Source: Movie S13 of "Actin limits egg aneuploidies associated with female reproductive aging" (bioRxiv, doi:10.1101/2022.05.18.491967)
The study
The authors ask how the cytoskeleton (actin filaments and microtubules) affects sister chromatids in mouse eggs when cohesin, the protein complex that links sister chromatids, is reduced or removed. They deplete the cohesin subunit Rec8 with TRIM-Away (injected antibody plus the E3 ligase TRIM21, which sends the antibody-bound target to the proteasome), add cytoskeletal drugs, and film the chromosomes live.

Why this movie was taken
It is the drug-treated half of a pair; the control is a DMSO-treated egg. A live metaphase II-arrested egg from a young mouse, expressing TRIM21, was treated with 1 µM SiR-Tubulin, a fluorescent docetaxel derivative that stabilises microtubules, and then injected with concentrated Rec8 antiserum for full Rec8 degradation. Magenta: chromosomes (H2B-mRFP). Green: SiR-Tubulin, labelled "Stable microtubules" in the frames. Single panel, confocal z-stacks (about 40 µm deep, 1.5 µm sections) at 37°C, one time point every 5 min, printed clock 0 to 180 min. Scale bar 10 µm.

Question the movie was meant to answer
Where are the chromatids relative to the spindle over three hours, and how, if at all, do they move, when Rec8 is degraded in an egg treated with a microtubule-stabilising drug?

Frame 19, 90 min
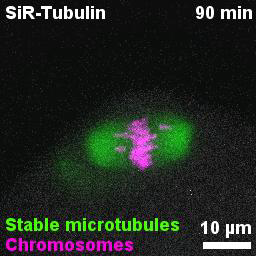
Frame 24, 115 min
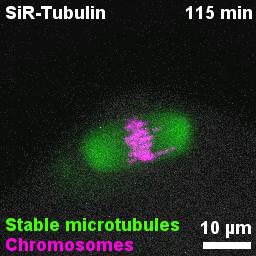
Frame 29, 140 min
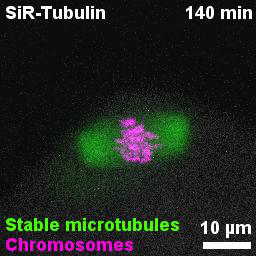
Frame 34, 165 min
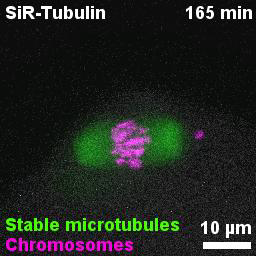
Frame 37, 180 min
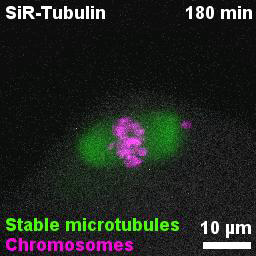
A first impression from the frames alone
The escaped chromatin swings around the outside of the pole and then comes back. The piece does not simply overshoot along the spindle axis. It sits at the pole's cortex-facing corner at 155 min, moves outward and around the end of the spindle at 160 to 165 min, continues toward the egg-interior side by 170 min, and lies closer to the corner again at 180 min. Its steps are roughly 2 to 3 µm per 5 min, while the spindle itself shifts by less. An arc around a pole suggests either a tether to microtubules outside the spindle or passive transport in circulating cytoplasm. Pulling by a kinetochore fibre inside the spindle does not explain it. Actin-driven streaming near the MII spindle is known in mouse eggs, but actin is not labelled here.

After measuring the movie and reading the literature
An escaped chromatid curves around the spindle's end
In one mouse egg with drug-stabilised microtubules, a loose chromosome half left the end of the spindle, curved around it for 25 minutes and came part-way back; one further egg, with actin also disrupted, showed a less regular swing around a pole, and what moves these pieces is untested.

What cannot be tested comes first. The cause needs a 3D track, cytoplasmic particles and labelled microtubules outside the spindle. These files have none of them, and my attempt to measure cytoplasmic flow failed while its spindle control worked.

What is seen is one piece in one egg. When Rec8 cohesin is destroyed in this metaphase II egg with stabilised microtubules, most chromatids stay near the equator. One passes through the right half-spindle by 150 min and lies outside the pole from 155 to 180 min. With the spindle axis refitted in every frame, it goes from 3.0 µm on the cortical side to 1.6 µm on the interior side, reaches 14.6 µm from the spindle centre, and returns to 11.8 µm and 1.1 µm on the cortical side. All four turns have the same sign in spindle and lab frames. Brightness and size fit one object. It does not regain its starting corner, and out-of-plane tilt could add to the loop.

The speed is ordinary: 0.41 µm/min in 2D, inside the bulk of the paper's SiR-Tubulin speeds (Fig. 3h). That comparison is loose, because the paper tracked leading ends in 3D, away from the equator.

Does it repeat? Of three spindle-labelled movies, two have a tracked escaped piece. Both pieces stay within 3.4 µm of the spindle edge and cross the pole region (2 of 2), but only S13 loops smoothly and returns laterally (1 of 2). In S17, with cytochalasin D, the piece stalls, reverses, is slower at 0.24 µm/min, and then swings from 7.0 µm on one side of the axis to 1.6 µm on the other. Part of that comes from the axis turning by 8 degrees. Rec8 was only partly removed there. S17 weakens, but does not exclude, actin-driven flow as the cause in S13.

A loose link to the pole is my leading reading, at about 0.4, by inference. No tether is visible at 165 min, when the piece is furthest out. Flow and confined wandering remain open.

The paper does not report this. Fig. 3f stops at 150 min, before the exit; 3g, 3h and S4d plot volume and speed. Fig. 4a shows outside pieces without comment in the passages read. The nearest paper opened, the published version PMC9858517, makes the same restricted-movement claim; what is left as new is this path. It is a small exception and does not contradict the averages.

S10, S12 and S15 lack a spindle label; S16 shows no escape in the frames viewed.

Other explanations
1) Actin-driven cytoplasmic flow, about 0.2. For: actin is intact in S13; streaming near the MII spindle is established knowledge; a vortex could give an out-and-back loop. Against: a swing in 1 of 1 actin-disrupted, spindle-labelled egg (S17), which is a different, less smooth path. Not measurable here: cytoplasmic texture did not register (0.16 to 0.53) while the spindle did (0.96 to 0.99). Not excluded.
2) Undirected confined wandering, about 0.25. For: one piece, five steps; S17 stalls and reverses. Against: same-sign turning in S13.
3) Out-of-plane tilt or projection, about 0.1. For: half-length falls 11.6 to 10.3 µm. Against: 4.6 µm lateral swing after 2D correction.
4) Different pieces in different frames, below 0.05: one outside piece per frame, steady brightness.

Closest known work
Nearest: PMC9858517, the published source (opened by keyword): same experiment and restricted-movement claim. Left as new: the path of one escaped chromatid around a pole. PMC12618256 (opened by keyword): REC8 removal scatters chromatids and cytochalasin D speeds it; no path around poles in the passages returned. PMC3149067 (opened by keyword): chromatids scatter and spindles rotate in human cells under metaphase arrest; somatic, with centrosomes. PMC2664963 (abstract only): DNA beads without kinetochores move poleward in mouse meiosis II. PMC4966953 (abstract opening only): streaming forces in mouse oocytes; no chromatids. The Arp2/3 streaming paper could not be opened.

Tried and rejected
First spindle segmentation failed, discarded and redone. Flow by patch correlation failed while the spindle control worked, so it is uninformative. No tether found at 165 min. Whole-egg drift rejected: outline steady. S17 automatic listing cluttered by plate fragments, replaced by seeded tracking. Other small S17 pieces, including a faint one beside the upper pole from about 165 min and a second lower piece, were not tracked.

